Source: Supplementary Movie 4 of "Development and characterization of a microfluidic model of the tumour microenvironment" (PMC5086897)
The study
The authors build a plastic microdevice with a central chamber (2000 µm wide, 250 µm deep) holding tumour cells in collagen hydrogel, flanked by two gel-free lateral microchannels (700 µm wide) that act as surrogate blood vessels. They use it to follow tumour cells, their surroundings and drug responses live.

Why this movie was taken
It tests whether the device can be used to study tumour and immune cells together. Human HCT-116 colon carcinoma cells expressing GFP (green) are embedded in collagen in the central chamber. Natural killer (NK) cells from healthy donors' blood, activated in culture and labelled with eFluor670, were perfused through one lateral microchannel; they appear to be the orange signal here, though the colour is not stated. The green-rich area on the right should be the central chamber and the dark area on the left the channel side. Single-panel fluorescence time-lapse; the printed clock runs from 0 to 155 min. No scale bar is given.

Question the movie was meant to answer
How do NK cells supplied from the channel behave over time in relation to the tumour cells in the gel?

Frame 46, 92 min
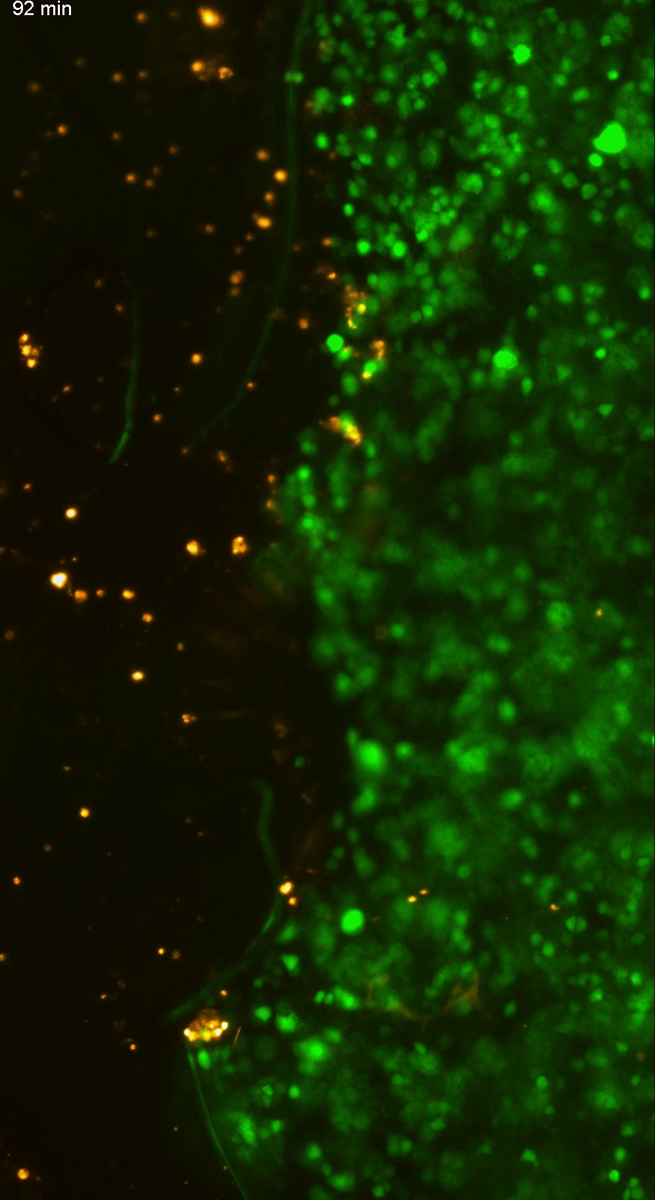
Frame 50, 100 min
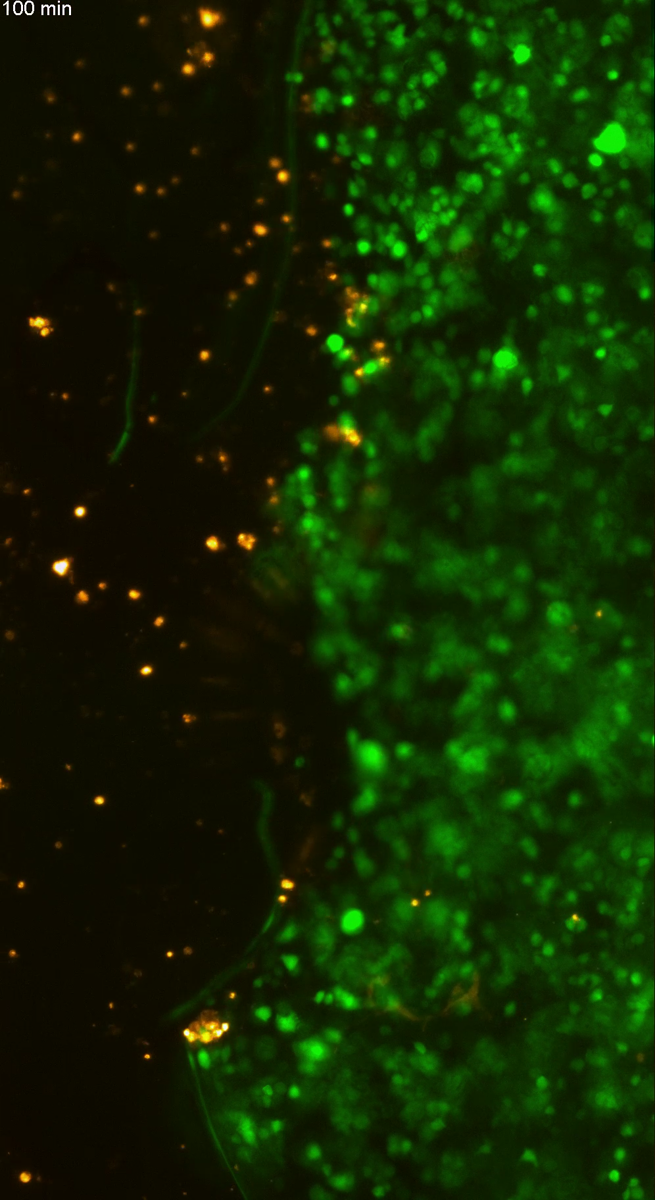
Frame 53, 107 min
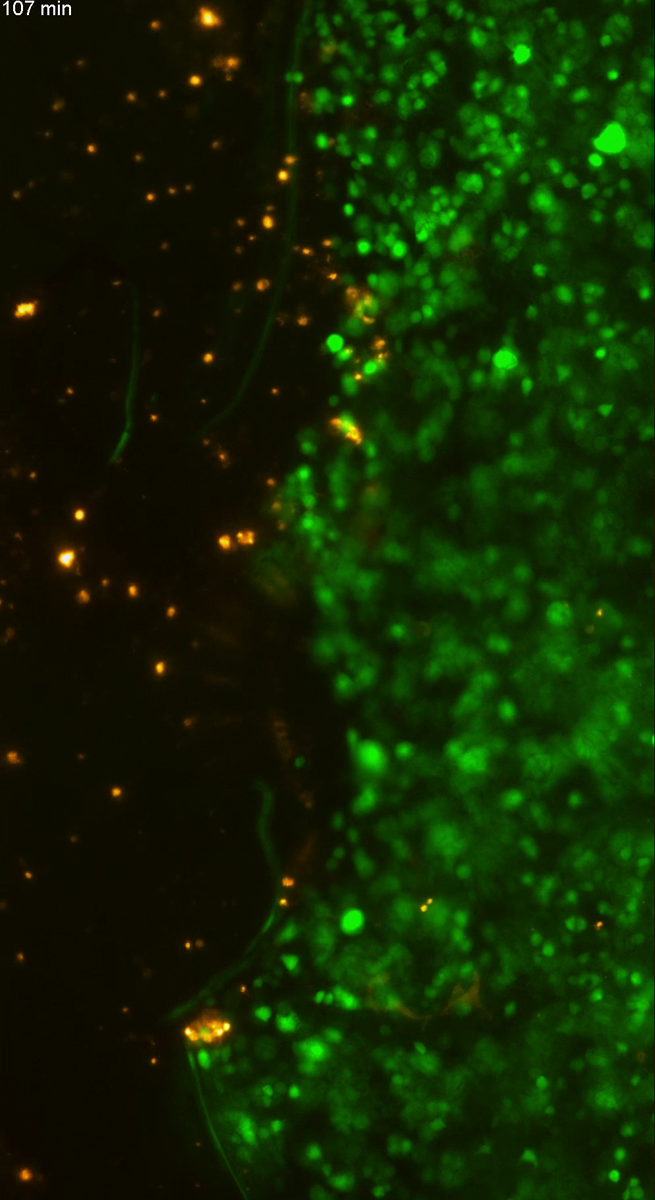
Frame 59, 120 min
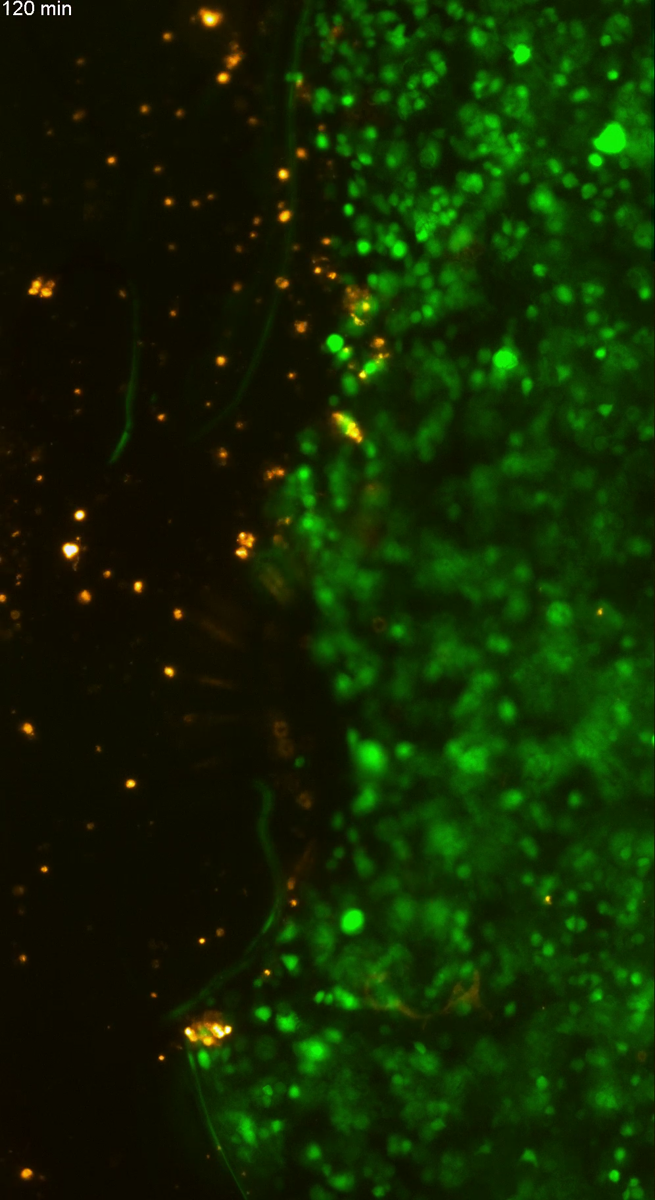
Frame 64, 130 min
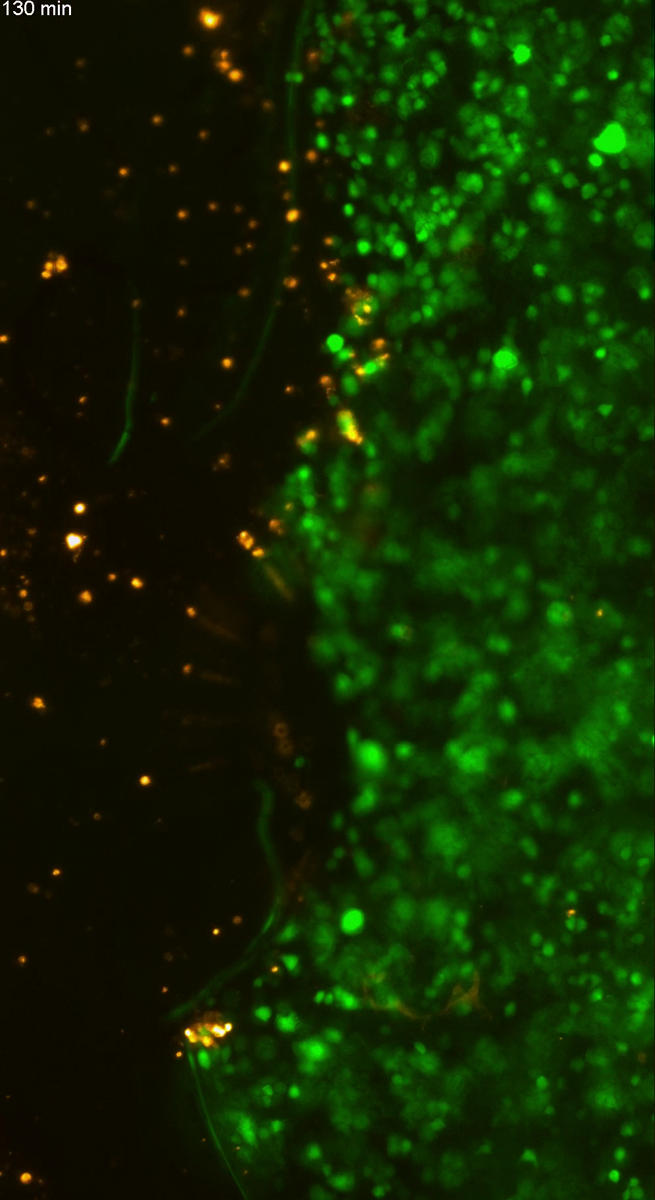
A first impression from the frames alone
Mobile labelled bodies over the tumour are thrown back together in one short interval. Seen: between 107 and 112 min the leader's signal vanishes from its deep position and a matching body appears several cell diameters channelward. Another body higher up makes a similar jump, while a fixed speck stays put. Identities across the gap are inferred. Established: independently crawling lymphocytes do not usually reverse in unison. Inference: a pressure or fluid pulse displaced cells that were not firmly held by matrix, which separates anchored from carried cells. If so, much of the apparent penetration is transport over or through the gel.

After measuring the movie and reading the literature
Several immune-labelled bodies over tumour swept back together
Within a few minutes all six singly followed moving bodies over the tumour gel, and probably a trailing pair, shifted back toward the channel while tumour cells and fixed specks stayed put, which points to fluid carrying them at that moment; what drove it, and how much of their earlier inward drift was also carriage, was not tested.

Some tests that would settle this cannot be run: there are no inert beads beside the NK cells, no depth series and no pressure or handling record. The cause and the depth of the moving bodies are therefore inference.

The movie is offered as natural killer (NK) cells penetrating a tumour-filled gel. Between 107 and 110 min, 6 of 6 singly linked mobile bodies over the gel moved back toward the channel, and a trailing pair probably did too. The brightest moved 49 px, then another 19 px by 112 min, against inward steps of 5-11 px before; its brightness was kept and nothing similar remained ahead. Two dim rings moved back 41 and 27 px in the same step. Three smaller bodies moved 24-42 px, but their links are weaker because two lost half or more of their signal. At least two faint specks could not be linked. The leader and rings then stalled together, and the leader nearly retraced its path inward.

Tumour cells shifted by at most 0.05 px and static red objects by 0.1 px, while the same test detects 4 px faults at three other frames. Stage shift and recoil of the cell-bearing gel are thus poor explanations. Focus was soft, which may explain some lost signal, but equal softness elsewhere brought no jump. The first step is about 57 um in one interval, well above NK crawling speeds quoted for collagen. Brief fluid carriage is the best explanation of the jump.

The wider claims are weaker. Channel and edge bodies, 53-55 per step, did not reverse on median, so a device-wide pulse is not supported. Without the two jump steps, gel bodies' step sizes correlate at only 0.37, 0.48 and 0.17, and channel bodies share no fluctuations (0.02-0.05). Earlier, 4 of 4 listed gel bodies turned from outward to inward, but one at about frame 9 and three at frames 15-18, while channel bodies kept moving inward. Whether the steady inward drift was carriage or crawling is therefore about even. Staying in place does not prove anchoring.

The passages read do not mention the reversal, and both stills in Supporting Fig. 5 precede it. Backflow from meniscus imbalance is known, and other NK studies control for fluid transport. What is new is this instance: a caution against reading all inward motion here as migration.

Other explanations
1. Active NK reversal: the ~4 um/min drift fits crawling (3-8 um/min in collagen quoted), but a ~57 um step shared by bodies of different sizes does not fit. About 3%.
2. Stage shift, red-channel misregistration or splice: static red objects move 0-0.1 px at this step while the test detects 4 px faults elsewhere. About 1%.
3. Focus change with different bodies coming into view: cannot explain the leader, whose brightness is kept, but could account for some small-body links and the lost pair, since focus is soft and their signal falls by half or more. About 8% as a substantial part.
4. Recoil of the gel: embedded tumour cells do not move; an unlabelled surface layer remains possible. About 6%.
5. Variant, not exclusive of the best explanation: fluid made the jump, but the drift before and after was substantially crawling. About 50%, given the weak correlations outside the jump.

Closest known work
Nearest opened: PMC9062321 (passages) reports unexpected backflow in multi-inlet networks from imbalance of meniscus pressures; same candidate mechanism, no gel or immune cells in what was read. Source PMC5086897 shows interstitial flow into the same kind of gel after large injections; forward only, beads only. PMC9358021 (passages) separates active NK entry from fluid-driven trajectories by controls and simulation; different device, no reversal seen in passages. PMC13518586 (passages) uses a flow-free NK chip with anti-evaporation steps; gives crawling speeds. PMC7617951 and PMC7295764: search openings only. Left as new: only this instance, a common backward shift of bodies over the gel in this NK-tumour movie, unreported in the passages read.

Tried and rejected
Global registration: no shift at the jump. Static red objects: misregistration at 39, 40, 44 only. Device-wide pulse: not supported, channel and edge bodies do not reverse on median. Shared channel fluctuations: residual correlation 0.02-0.05, none found. Shared speed of gel bodies outside the jump: weak, 0.37, 0.48, 0.17. Pillar crossing: red tracks cross the outlines of Supporting Fig. 5, but these were transferred by eye and no depth is known, so it is not used as evidence. Failed or unused: a check gave no output; early automatic tracks in a check and two static plus body-3 tracks in a check latched on wrong targets.

